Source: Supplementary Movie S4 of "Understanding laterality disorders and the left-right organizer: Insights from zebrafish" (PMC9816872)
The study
A review of human left-right laterality disorders and of what zebrafish embryos have taught about the left-right organizer, which in zebrafish is a transient tailbud structure called Kupffer's vesicle (KV). Its precursors are called dorsal forerunner cells (DFCs).

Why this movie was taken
It illustrates the DFC/KV cell lineage in a living embryo. The embryo carries the transgene Tg(dusp6:memGFP), which puts membrane-localized GFP (green) in DFC/KV cells. The GFP signal is superimposed on a brightfield image (grey) in a single panel. No treatment is mentioned. Filming runs from the 90% epiboly stage to the 2-somite stage. The printed clock is hours:minutes:seconds, from 00:00:00 to 01:25:00 over 171 frames, so about 30 s per frame if evenly spaced. No scale bar or body-axis orientation is given for this movie.

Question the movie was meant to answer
How do the position, shape and arrangement of the labelled cells change, if at all, over this period of development?

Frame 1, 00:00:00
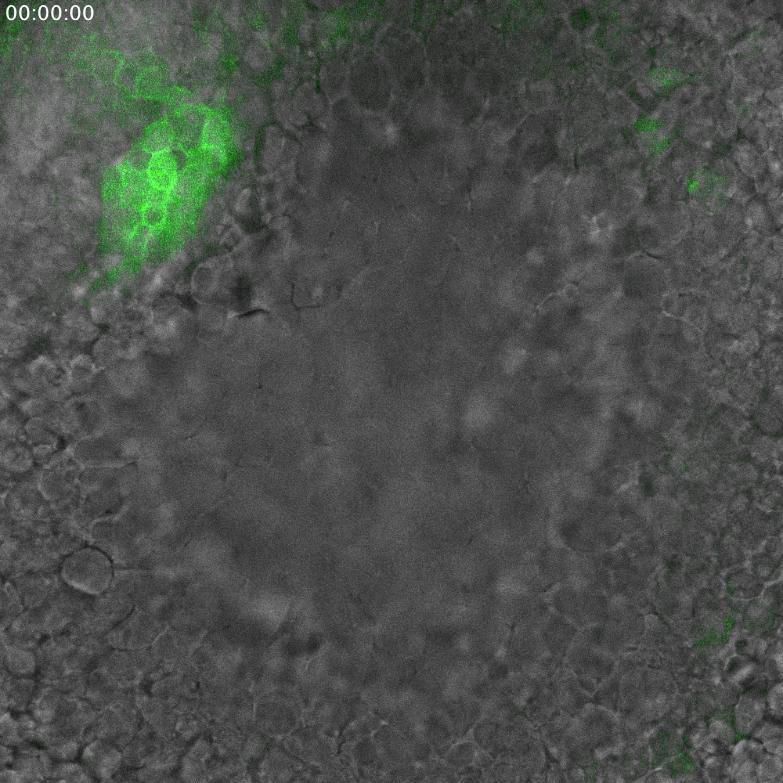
The embryo is closing its blastoderm over the yolk, with the dorsal forerunner cells (DFCs) gathered close to that edge. The view appears to be toward the vegetal pole: a ring of small, rounded cells surrounds a smooth, nearly cell-free centre, most likely yolk still exposed or covered only by thin layers, as expected at 90% epiboly. The labelled cluster therefore probably marks the dorsal side.

From other work, DFCs delaminate from the dorsal surface epithelium and are dragged vegetally through apical contacts with the enveloping layer and yolk syncytial layer. By about 90% epiboly most have lost those contacts, and adhesion between DFCs keeps detached cells with the group (PMC8460252). They later polarize around shared apical sites, open a lumen and grow motile cilia, whose flow in Kupffer's vesicle biases left-right patterning. The movie asks how this group gets rearranged toward that organ.

For now the DFCs form one cohesive, oblong group beside the margin, with memGFP outlining tightly packed cells of unequal apparent size. No lumen is recognizable; the small rings inside look like individual cell outlines. Fainter patches elsewhere around the ring may be other cells with dusp6 promoter activity, since dusp6 responds to FGF, but their identity is unclear.

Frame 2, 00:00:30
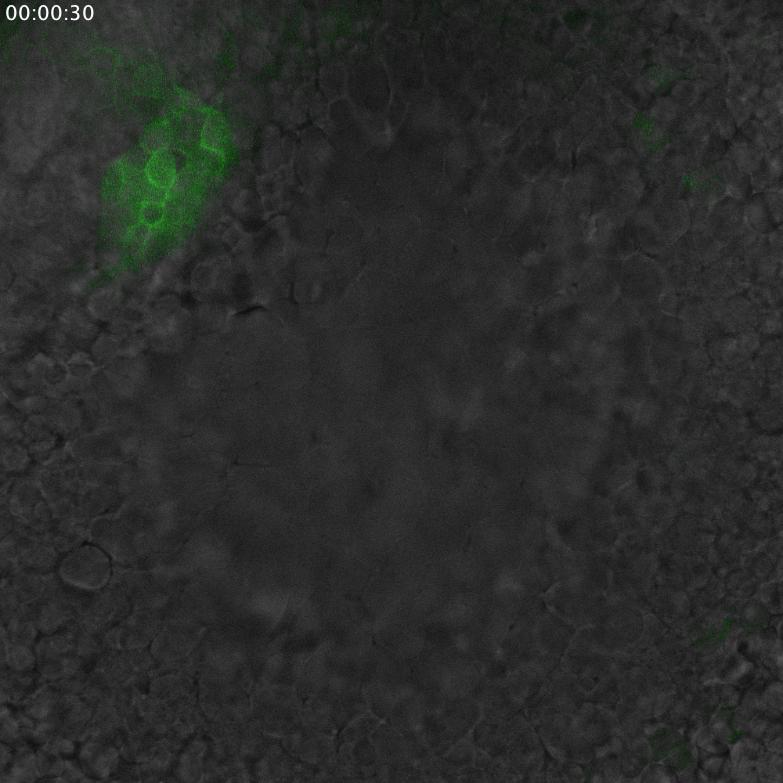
The DFC cluster did not visibly move or rearrange over these 30 seconds. The same cells keep their neighbours, and the group keeps its oblong outline and its distance from the margin, as expected if collective migration and epiboly proceed over minutes. memGFP and brightfield dim together across the whole field, so this is a change in exposure or display, not loss of the reporter.

The membrane outlines are now easier to separate. One large, rounded cell sits mid-cluster with a smaller ring nearby, and the same two were present 30 seconds earlier, which supports reading them as stable cell outlines. The small ring's dark interior could be cytoplasm, which a membrane-tethered GFP leaves mostly unlabelled, or a cell cut near its end; nothing yet shows a shared lumen. The dark gap beside the large cell may be a weakly expressing or unlabelled neighbour, or a space between cells.

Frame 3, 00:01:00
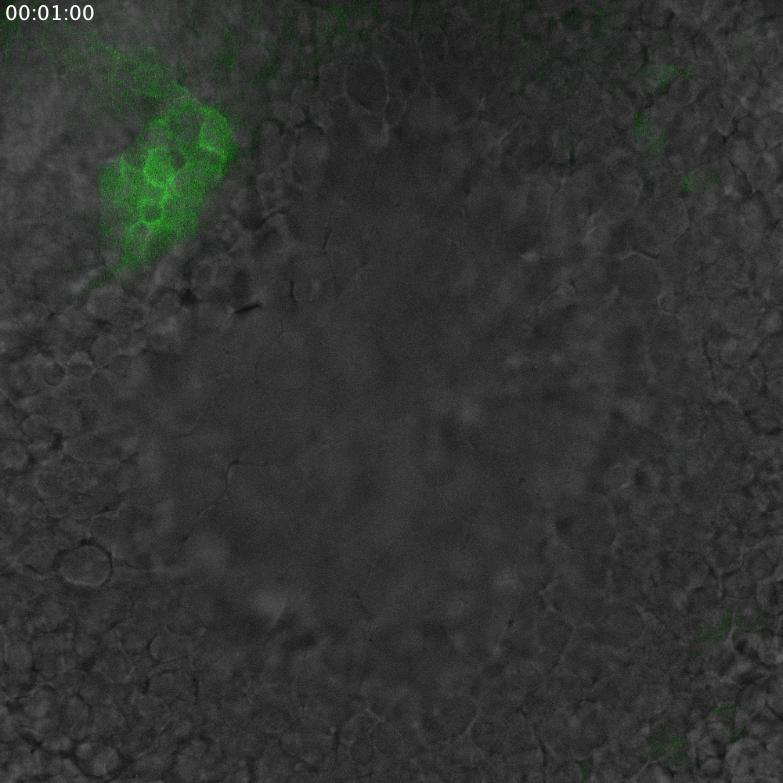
The DFCs are still one cohesive group that keeps its neighbours and its place beside the margin, with no net advance visible in this half-minute. The small changes are at their contacts: the large mid-cluster cell looks less round and more angular, and memGFP shows a clearer run of membrane joining it to the smaller ring and to another outline just beyond. Adherent cells probably adjust their cortical tension and contacts this way while holding together, but a slight focal shift could look the same, so this is not yet rearrangement. The slightly stronger memGFP signal is too fast to be new reporter synthesis.

Over the smooth centre, a thin angular line now stands out more clearly. It resembles a border between broad, flat cells, which favours a thin covering, probably enveloping layer, over bare yolk there. The dark spot beside the large cell persists without enlarging, so there is still no sign of an opening lumen.

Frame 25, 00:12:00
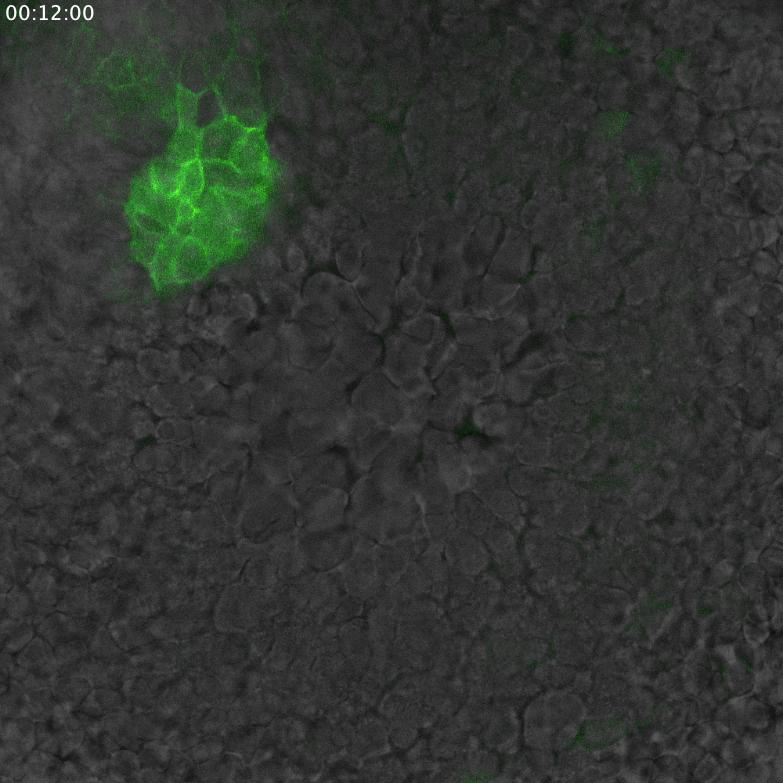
The blastoderm is closing over the vegetal pole: cells fill the formerly smooth centre, most quickly between about 4 and 9 minutes, leaving dark crevices between them. Deep cells are probably converging beneath the enveloping layer as epiboly ends. Filling this fast may also include cells rising into focus.

The DFCs shift toward the closure site by only about a fifth of the group's length, and neighbouring cells move nearly as far, so other cells now occupy the ground ahead of them. Their group becomes rounder by broadening, its labelled area growing by roughly a quarter, while its tapered end draws in. More of the cluster entering the focal plane could add to this. At the opposite end, labelled cells extend around a dark gap toward fainter labelled cells, perhaps stragglers joining or a tether to neighbouring tissue.

Inside, the large mid-cluster cell narrows, and memGFP membranes brighten and meet around small outlines at the centre. This could be early apical clustering, as described for DFCs elsewhere, but memGFP does not mark apical identity and sharper focus would also brighten outlines. The dark spot beside the large cell closes, arguing against it being a lumen.

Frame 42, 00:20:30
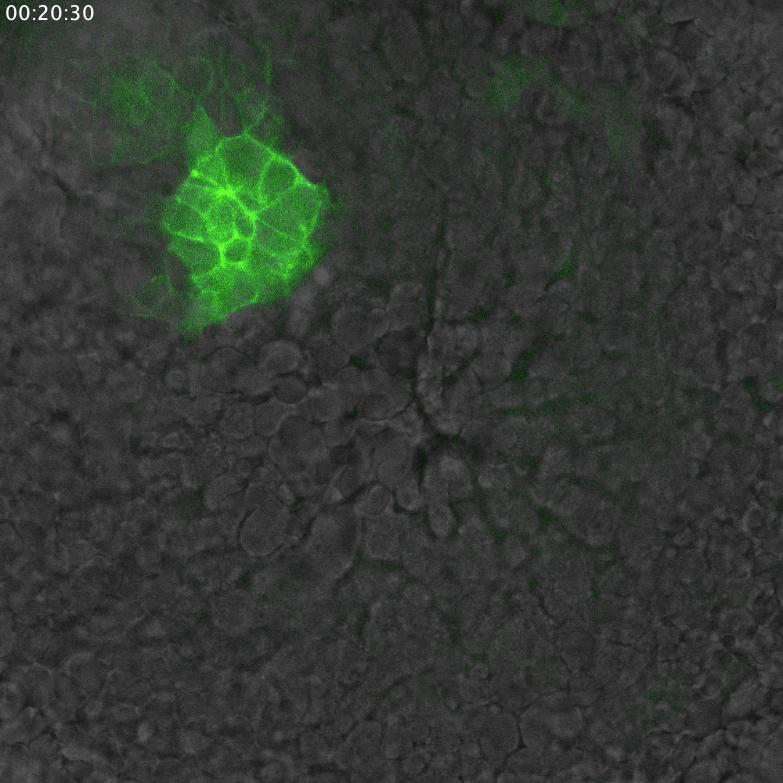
The DFCs are now rearranging as well as migrating: they advance steadily toward the closure site, covering nearly twice the distance of nearby unlabelled cells, while their cells begin to organize around shared internal points. From about 16 minutes memGFP membranes converge on a bright focus, and by 19 minutes wedge-shaped cells radiate from it, with a few small outlines beside it. This strengthens the earlier suggestion of apical clustering. In other work, DFCs join apical contacts into rosettes that later merge around the lumen. Here, stacked membranes alone would brighten the focus, and memGFP cannot show polarity. The small rings could be narrow cell ends or tiny spaces, so a lumen is still unproven.

At the trailing end, a labelled cell draws into a blunt point and the dark gap beside it narrows, then is crossed by thin, faint membranes. The gap therefore is probably occupied by dim or unlabelled cells rather than being sealed by the DFCs, and the cluster keeps its contact with the fainter cells behind. Ahead, crevices between deep cells resolve into a branched cleft, probably where the converging margins are meeting.

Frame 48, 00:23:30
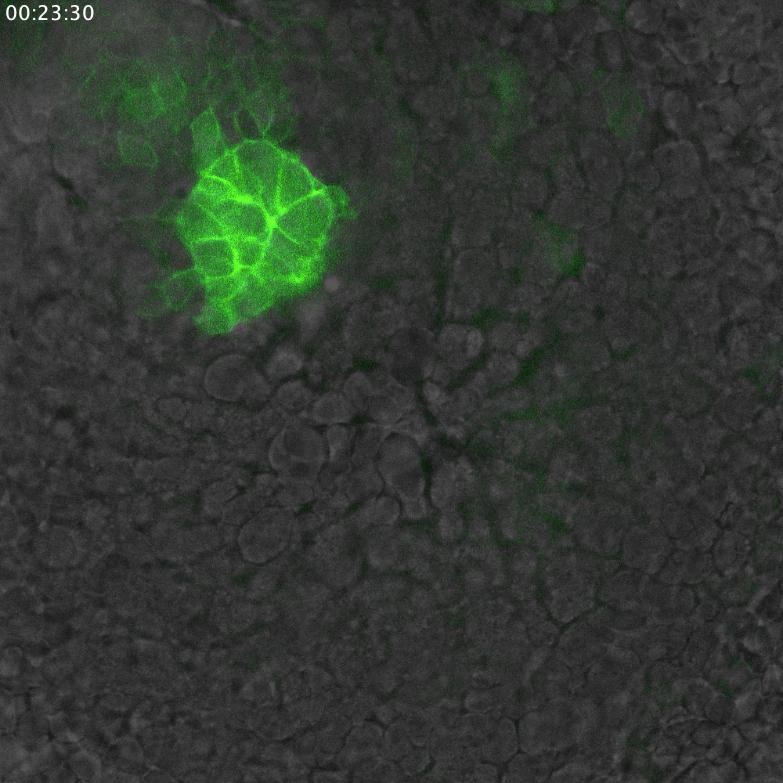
The DFCs are consolidating their internal organization: a single dominant rosette replaces the looser set of meeting points while the group creeps on toward the closure site. The long membrane ridge between the earlier bright points persists, but its end nearer the closure site becomes the main focus, and by 23:30 several wedge-shaped cells taper into it. Shared apical constriction or merging adhesion sites could draw cells in like this, though memGFP cannot show which.

The small rings beside the focus narrow and mostly vanish by about 22:30, leaving bright membrane junctions. This favours narrow cell ends, squeezed out or leaving the focal plane, over small spaces that would be expected to grow into a lumen.

The outer border rounds further, and a small labelled bulge appears on one flank, perhaps a bleb or protrusion. A pointed trailing cell still touches the cluster, so the link to the fainter cells behind holds. The cleft at the closure site also persists.

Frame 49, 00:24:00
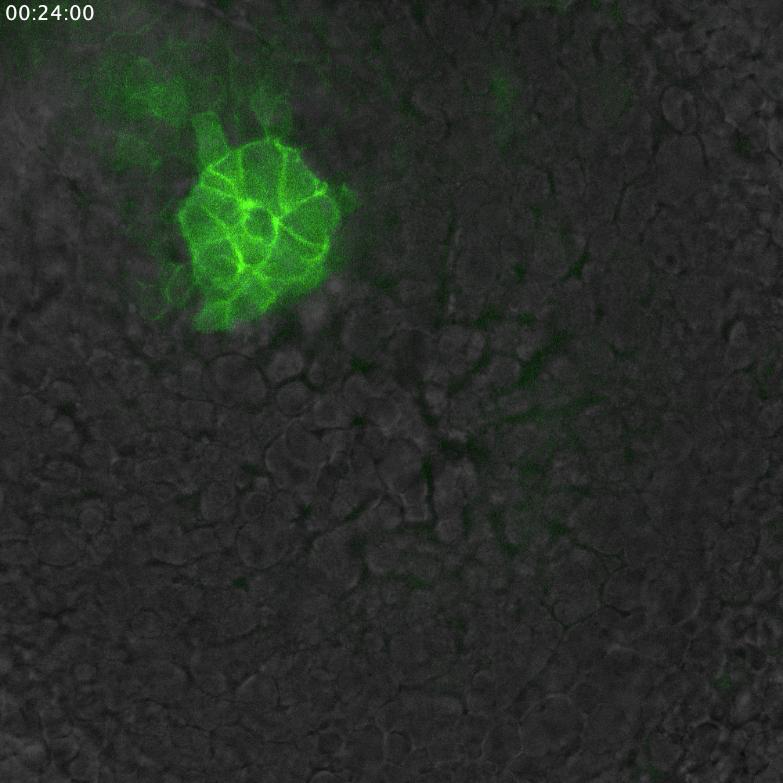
The DFCs stay put over this half-minute, but a different level of their internal architecture comes into view: the neat single rosette becomes several membrane junctions around a small, sharply outlined ring, with a second compartment against it. Neighbouring wedge-shaped cells keep their places and still taper toward these junctions. Unlabelled cells also change outline across the whole field, so a focal shift probably accounts for most of this; a ring this size opening in 30 seconds is less likely.

The ring's return corrects my last note: the loss of small rings by 22:30 need not mean that cell ends were squeezed out, so it was weak evidence against a lumen, and the single focus may depend on depth. The ring's interior is no darker than the interiors of neighbouring cells, which favours a narrow cell profile, perhaps one cell's inner end, over a fluid space, though a tiny space is not excluded. Persistence and growth with cells arranged around it would favour a lumen. The trailing labelled cell remains in contact, now looking blunter.

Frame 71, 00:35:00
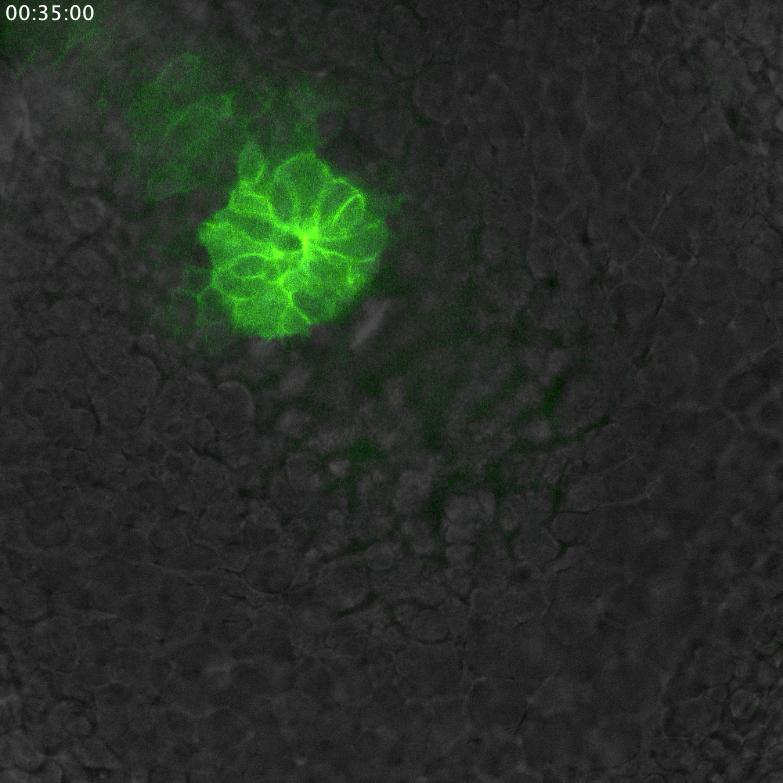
The DFCs are turning from a packed cluster into a radial rosette, probably the epithelial organization that precedes Kupffer's vesicle. From about 27 to 31 minutes, rounded, polygonal cells become petal-like wedges pointing inward. Bright memGFP junctions once scattered around the ring gather against it, mostly on one side, as expected if separate apical sites are merging, though memGFP cannot identify apical surfaces.

The ring persists throughout, so it is no momentary focal effect, and wedges surround it. Its interior stays about as dark as the wedge cells' own interiors, and it narrows after about 31 minutes instead of growing. That fits a constricting cell end better than an opening lumen, although a small space cannot be excluded.

On the flank away from the trailing cells, DFCs put out short, spiky protrusions from about 26 to 31 minutes, then smooth their border. DFCs are known to form such protrusions (PMC4958335); here they stop as the rosette becomes orderly.

The group moves further, but nearby unlabelled cells shift too, so part of this is shared tissue movement or drift. The trailing cell shortens into a small rounded profile still touching the cluster, and the fainter labelled cells follow, weakening the idea of detachment.

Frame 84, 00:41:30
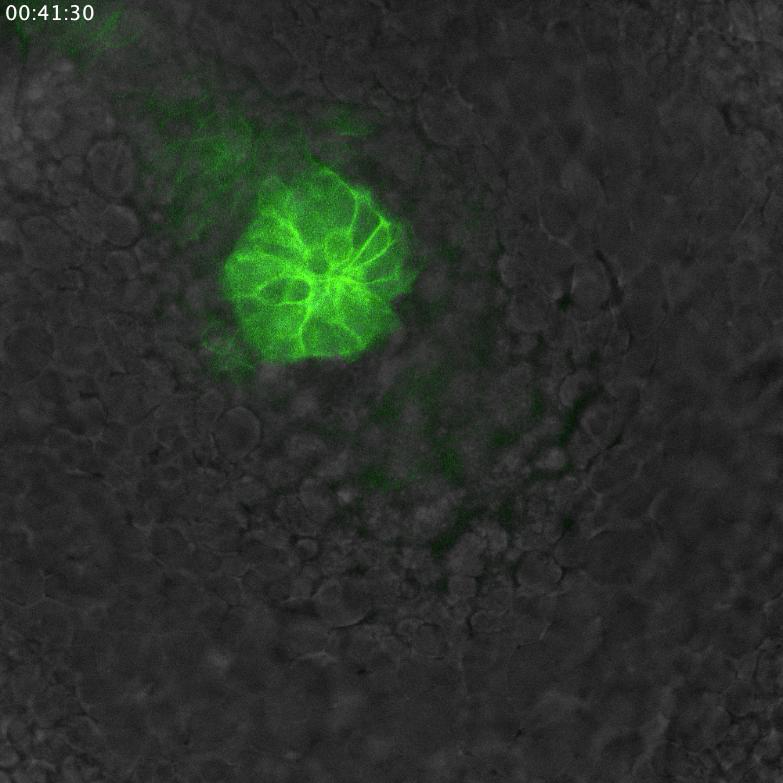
The DFCs hold their rosette and tighten it, probably elongating along an apical-basal axis. On the flank away from the fainter labelled cells' side they become slender wedges whose memGFP-outlined sides converge on the centre. Most petals remain recognizable, so cells are changing shape more than exchanging neighbours.

The central ring loses its crisp bright rim by about 37 to 38 minutes as junctions gather into a focus beside it, but it does not close: a small dark compartment keeps the same place through 41:30. It is still no darker than many surrounding cell interiors and does not grow, so a cell profile remains more likely than an opening lumen. From about 39 minutes a rounded outline containing signal like its neighbours also sharpens beside the focus, probably another cell crossing the focal plane. Lumen opening remains unproven.

The group's drift is largely shared with nearby unlabelled cells, so active migration seems minor. The small trailing cell blends into the border, probably incorporated, while a faint labelled cell on one flank sharpens, then blurs, still outside the rosette.

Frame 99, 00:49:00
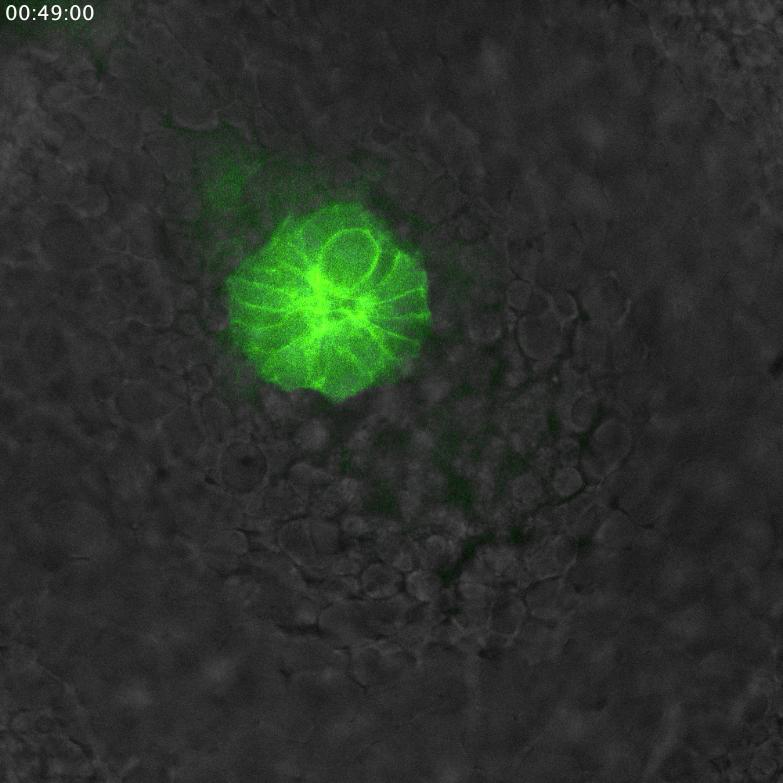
The DFCs are completing their rosette: slender, wedge-shaped cells now taper inward around almost the whole group, including flanks that held broader outlines at 41:30. The border rounds up with them, which suggests that tension and adhesion are being organized around a common centre.

memGFP membranes crowd there into a bright ridge and network, most strongly after about 46:30. The central dark compartment shrinks and brightens without enlarging, and by 48 to 49 minutes it is lost into this network together with the small outlines beside it. All were probably cell profiles. Tiny dark gaps appear within the network, but none is a clear lumen.

One cell on the flank nearer the faint labelled cells becomes a large, smooth oval touching the focus, emerging from about 46 minutes and plainest at 49:00. It may be rounding for mitosis, as dividing cells do toward the apical side in other epithelia, but no division is visible and a new focal level could reveal such a profile.

Neighbouring unlabelled cells shift about three-quarters as far as the group, so this displacement is again mostly shared. The faint flank cell fades from view.

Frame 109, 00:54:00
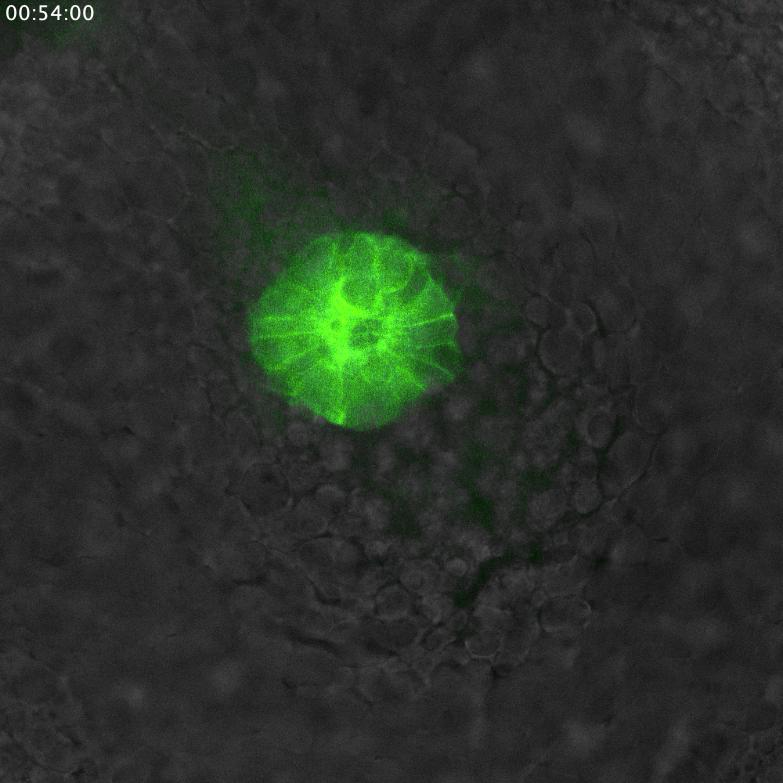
One cell of the rosette divides, confirming the mitosis suspected at 49:00. Its smooth oval lengthens by 50:00, its outline pinches at 50:30, and by 51:30 two smaller rounded daughters lie side by side, one against the central focus and the other nearer the border. Cytokinesis, driven by a contractile actomyosin ring, fits that pace. Both daughters stay within the rosette, so the group gains a cell while the surrounding wedges keep their radial order. In other work on Kupffer's vesicle, cytokinetic bridges move to the rosette centre and help start the lumen; no bridge can be resolved here.

At the centre, memGFP membranes are rearranging around small dark gaps. From about 51:30 these gather into a more distinct compartment, still crossed by signal at 54:00, with a tiny ring beside it. This is the best candidate yet for small apical spaces beginning to merge, but narrow cell tips could look alike. Nearby unlabelled cells share most of the group's displacement.

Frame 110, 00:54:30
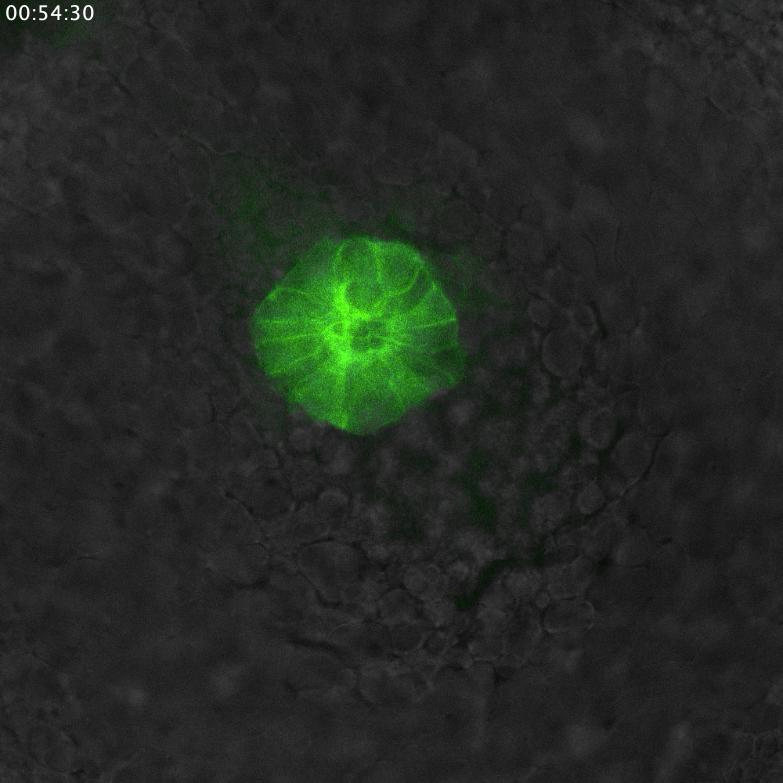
The rosette holds its radial order over this half-minute, and its central compartment persists, which modestly strengthens the case for small apical spaces gathering there. The compartment keeps its place and approximate size, but memGFP strands now divide its interior more clearly into several small dark pockets, and the tiny ring beside it remains separate. In other work, small lumens between apical membranes coalesce as Kupffer's vesicle opens. Here the strands could be membranes still separating such spaces, or the narrow tips of wedge cells crossing the focal plane, and no pockets are seen to fuse.

The two daughters keep their positions, the inner one still pressed against the bright central membranes, so neither has yet visibly regained a wedge shape. A rounded outline near the border beside them and a curved cell edge on another flank become clearer, but unlabelled cells change appearance too, so a slight focal shift probably explains this rather than new rounding or another division.

